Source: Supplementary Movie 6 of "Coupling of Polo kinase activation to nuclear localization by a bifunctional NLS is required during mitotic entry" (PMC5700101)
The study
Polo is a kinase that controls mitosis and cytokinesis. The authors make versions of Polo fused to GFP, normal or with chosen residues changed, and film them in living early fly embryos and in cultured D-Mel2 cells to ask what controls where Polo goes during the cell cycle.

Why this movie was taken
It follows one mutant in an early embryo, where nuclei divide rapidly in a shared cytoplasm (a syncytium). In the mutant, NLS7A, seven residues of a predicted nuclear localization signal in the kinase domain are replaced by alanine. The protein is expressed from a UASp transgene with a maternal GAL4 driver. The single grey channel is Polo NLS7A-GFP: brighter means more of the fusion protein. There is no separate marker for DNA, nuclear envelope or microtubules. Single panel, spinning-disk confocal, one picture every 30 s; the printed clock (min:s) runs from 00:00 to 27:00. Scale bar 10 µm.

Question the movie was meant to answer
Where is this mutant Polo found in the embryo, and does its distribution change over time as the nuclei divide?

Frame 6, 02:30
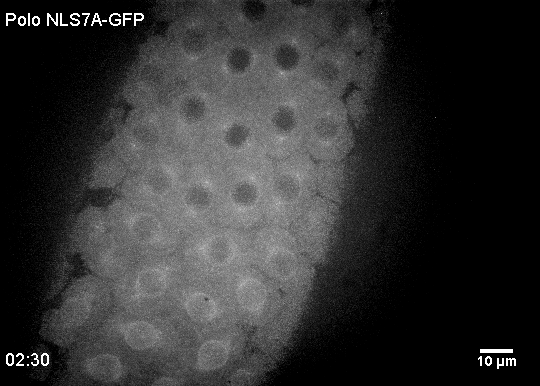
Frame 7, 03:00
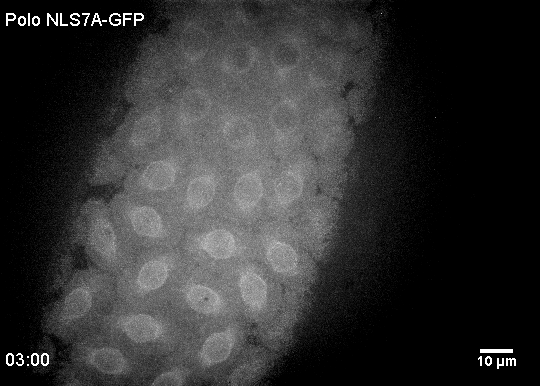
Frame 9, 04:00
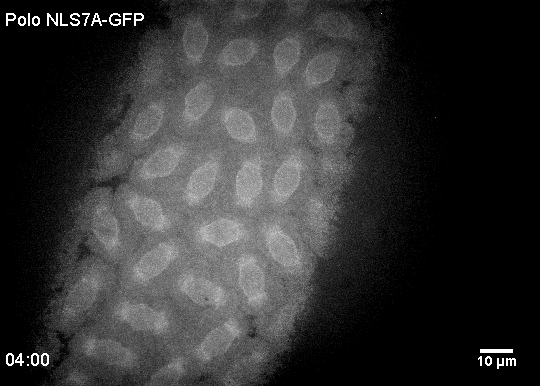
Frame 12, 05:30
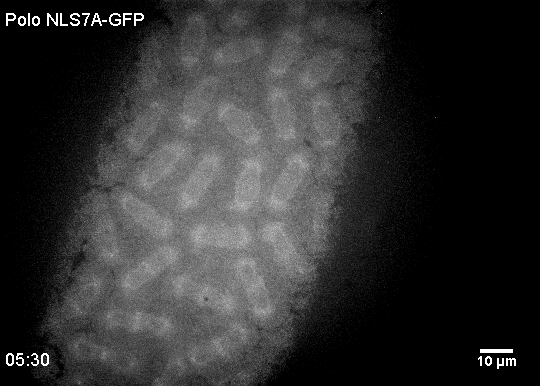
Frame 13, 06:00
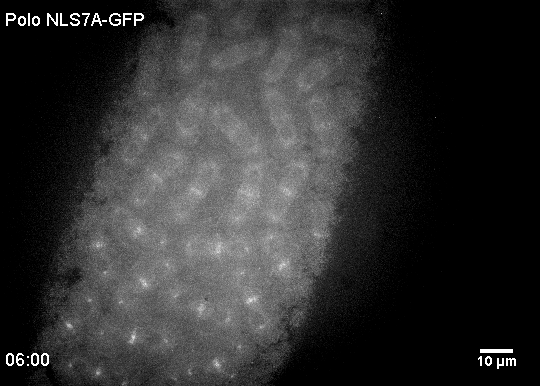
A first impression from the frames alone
Mutant Polo loses the compact centrosome core before nuclei open, spreads as polar haze or caps through early mitosis, and regains sharp dots only at mitotic exit. Seen: sharp dots flank each nucleus at 00:00, lose contrast by 01:30-02:00 while nuclei are still sharply dark, and turn to haze. Spindles then carry broad caps without a sharp dot, and compact dots return with the midzone bars at about 06:00-06:30. The second division repeats this, with dimming from about 12:00, haze by 14:30 and dots again by 19:00-19:30. Known: centrosomal Polo normally falls before breakdown, and the notes say the study's wild-type dots stay sharp through it. Inference: the seven-residue change, or the mutant's constant cytoplasmic residence, may weaken core docking only in the high-Cdk1 state, while interphase docking is intact. A defect restricted to one cell-cycle phase is not expected from a simple import mutation.

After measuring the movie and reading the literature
Mutant Polo leaves centrosomes for haze during mitosis
In one filmed fly embryo, over two divisions, a mutant Polo kinase fades from its sharp dots on centrosomes before the nucleus opens while a diffuse halo grows around them, and returns as dots when division ends; the normal-Polo movie keeps its dots.

What cannot be tested comes first: there is one NLS7A embryo movie, with no ER or centrosome marker and no z-stack, so the cause remains inference.

Polo normally marks centrosomes as embryonic nuclei prepare to divide and stays at spindle poles through mitosis. The first reader said NLS7A leaves the centrosome core before nuclei open, becomes haze, and returns at exit. The pixels support this. Of 54 nuclei that began with clear dots (19 in the first division, 35 in the second), 50 had lost them by the frame before opening; the four exceptions lie mostly at the margin with doubtful opening times. One minute before opening, the mean score is already about half, while the nucleus is as dark as before. Whole-field dots go from 53 to background and back to 70, and again from 86 to background to 99. Before most nuclei open, the core roughly halves and the halo roughly doubles in both divisions.

The controls keep dots but are not flat. WT contrast falls to 0.56-0.75 and T182A to about 0.47 during mitosis, against 0.24-0.30, the noise level, for NLS7A. T182A dots rise until breakdown, opposite to NLS7A, though its halo also rises modestly. Dots in NLS7A at half strength would often be missed, so 'lost' means strongly reduced. Bleaching is excluded by the return. Focus is unlikely: the poles remain visible, no region keeps dots, and Fig. 2e, described as a projection through the nucleus, lacks them too.

The proposed cause is weaker. A general failure to dock at mitotic centrosomes conflicts with the metaphase cultured cell in Supplementary Fig. 5a, and cytoplasmic residence fails to explain T182A. I favour, at about even odds, capture by membranes round the spindle and poles: the haze matches published ER geometry and a reviewer called it ER. Against it, the core fades minutes before polar ER is reported to gather, and T182D, with a similarly weakened contact, keeps its dots. The normal Polo pulse, which declines before breakdown in wild type, may set the early start.

The paper already states that NLS7A lies round the spindle rather than on kinetochores and centrosomes 'for unknown reasons', and Fig. 2e pictures dots, no dots, dots. What remains new is a timing and core-to-halo detail from one embryo. The decisive test is NLS7A with ER and Cnn or Spd-2 markers in z-stacks, with ER positioning perturbed.

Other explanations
1. Intrinsically weaker core docking in the embryo's mitotic state (first reader), about 25%. For: kinetochores are lost too; the core falls before polar ER is reported to build. Against: sharp metaphase dots in cultured cells; T182D and even PBDmut keep some mitotic dots in embryos.
2. Exaggerated normal pulse, about 18%. For: WT Polo-GFP peaks in mid-late S phase and declines well before breakdown (PMC9156973); both controls here lose part of their contrast in mitosis. Against: WT keeps 0.56-0.75 and T182A rises until breakdown; it does not predict missing kinetochores.
3. Focus, about 5%. Against: poles stay in view as haze; no band or margin keeps dots; Fig. 2e, described in Methods as projected over planes holding the nucleus, shows no mitotic dots; 2 of 2 divisions. Not closed: the movie is not stated to be a projection and no z-stack is available.
4. Bleaching, saturation, duplicated frames: <1%; dots return to full strength.
5. Masking by haze or noise: partial; dots at or under about half strength are often missed singly, so 'gone' means reduced below that.
6. Competition with endogenous Polo or expression difference: untested here; the paper reports similar expression of all forms.

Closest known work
Nearest is the source, PMC5700101 (opened): reports mitotic absence from centrosomes and spindle-surrounding signal, and pictures the return. Left as new: only the timing before nuclear opening and the core/halo measurement, in one embryo.
PMC9156973 (opened, passages): WT Polo-GFP at embryo centrosomes peaks in mid-late S phase and declines well before breakdown; same direction of timing, but wild-type protein and no halo in the passages read.
PMC4331435 (opened, passages): ER gathers round the nucleus, then spindle and poles, brought on by Cyclin A, bright at the telophase midzone; same geometry, no Polo.
PMC10690056 (opened, passages): ER build-up at poles after Rab1 loss weakens mitotic recruitment of Cnn, Spd-2 and gamma-tubulin with normal interphase levels; similar phase restriction, different cause.
PMC6119860 (opened, passages): review of NLS masking; passages returned do not mention this loss.
PMC8325959, PMC6733597 (abstracts only): Ana1 and Spd-2 recruit Polo.

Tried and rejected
Spindle averaging gave few objects in frames 8-12 and in WT (1-7), so only main frame 34 (n=30, no dot) and T182A (n=36 and 28, clear dots) are usable. T182A tracking collapses after frame 14 (31% >20 at frame 15) and at frames 41-42 (59%, 40%); I attribute this to lost tracks because pole dots are visible in a check, but that was not measured separately. WT whole-field counts include kinetochores and specks, so tracked dots were used. WT and NLS7A movies differ in noise and in cycle speed (breakdown-to-breakdown roughly 9 versus 12.5 min by frame), so the WT comparison is not phase- or noise-matched; T182A (about 13.5 min) is closer. Duplicate-frame check negative. Searches found nothing closer.

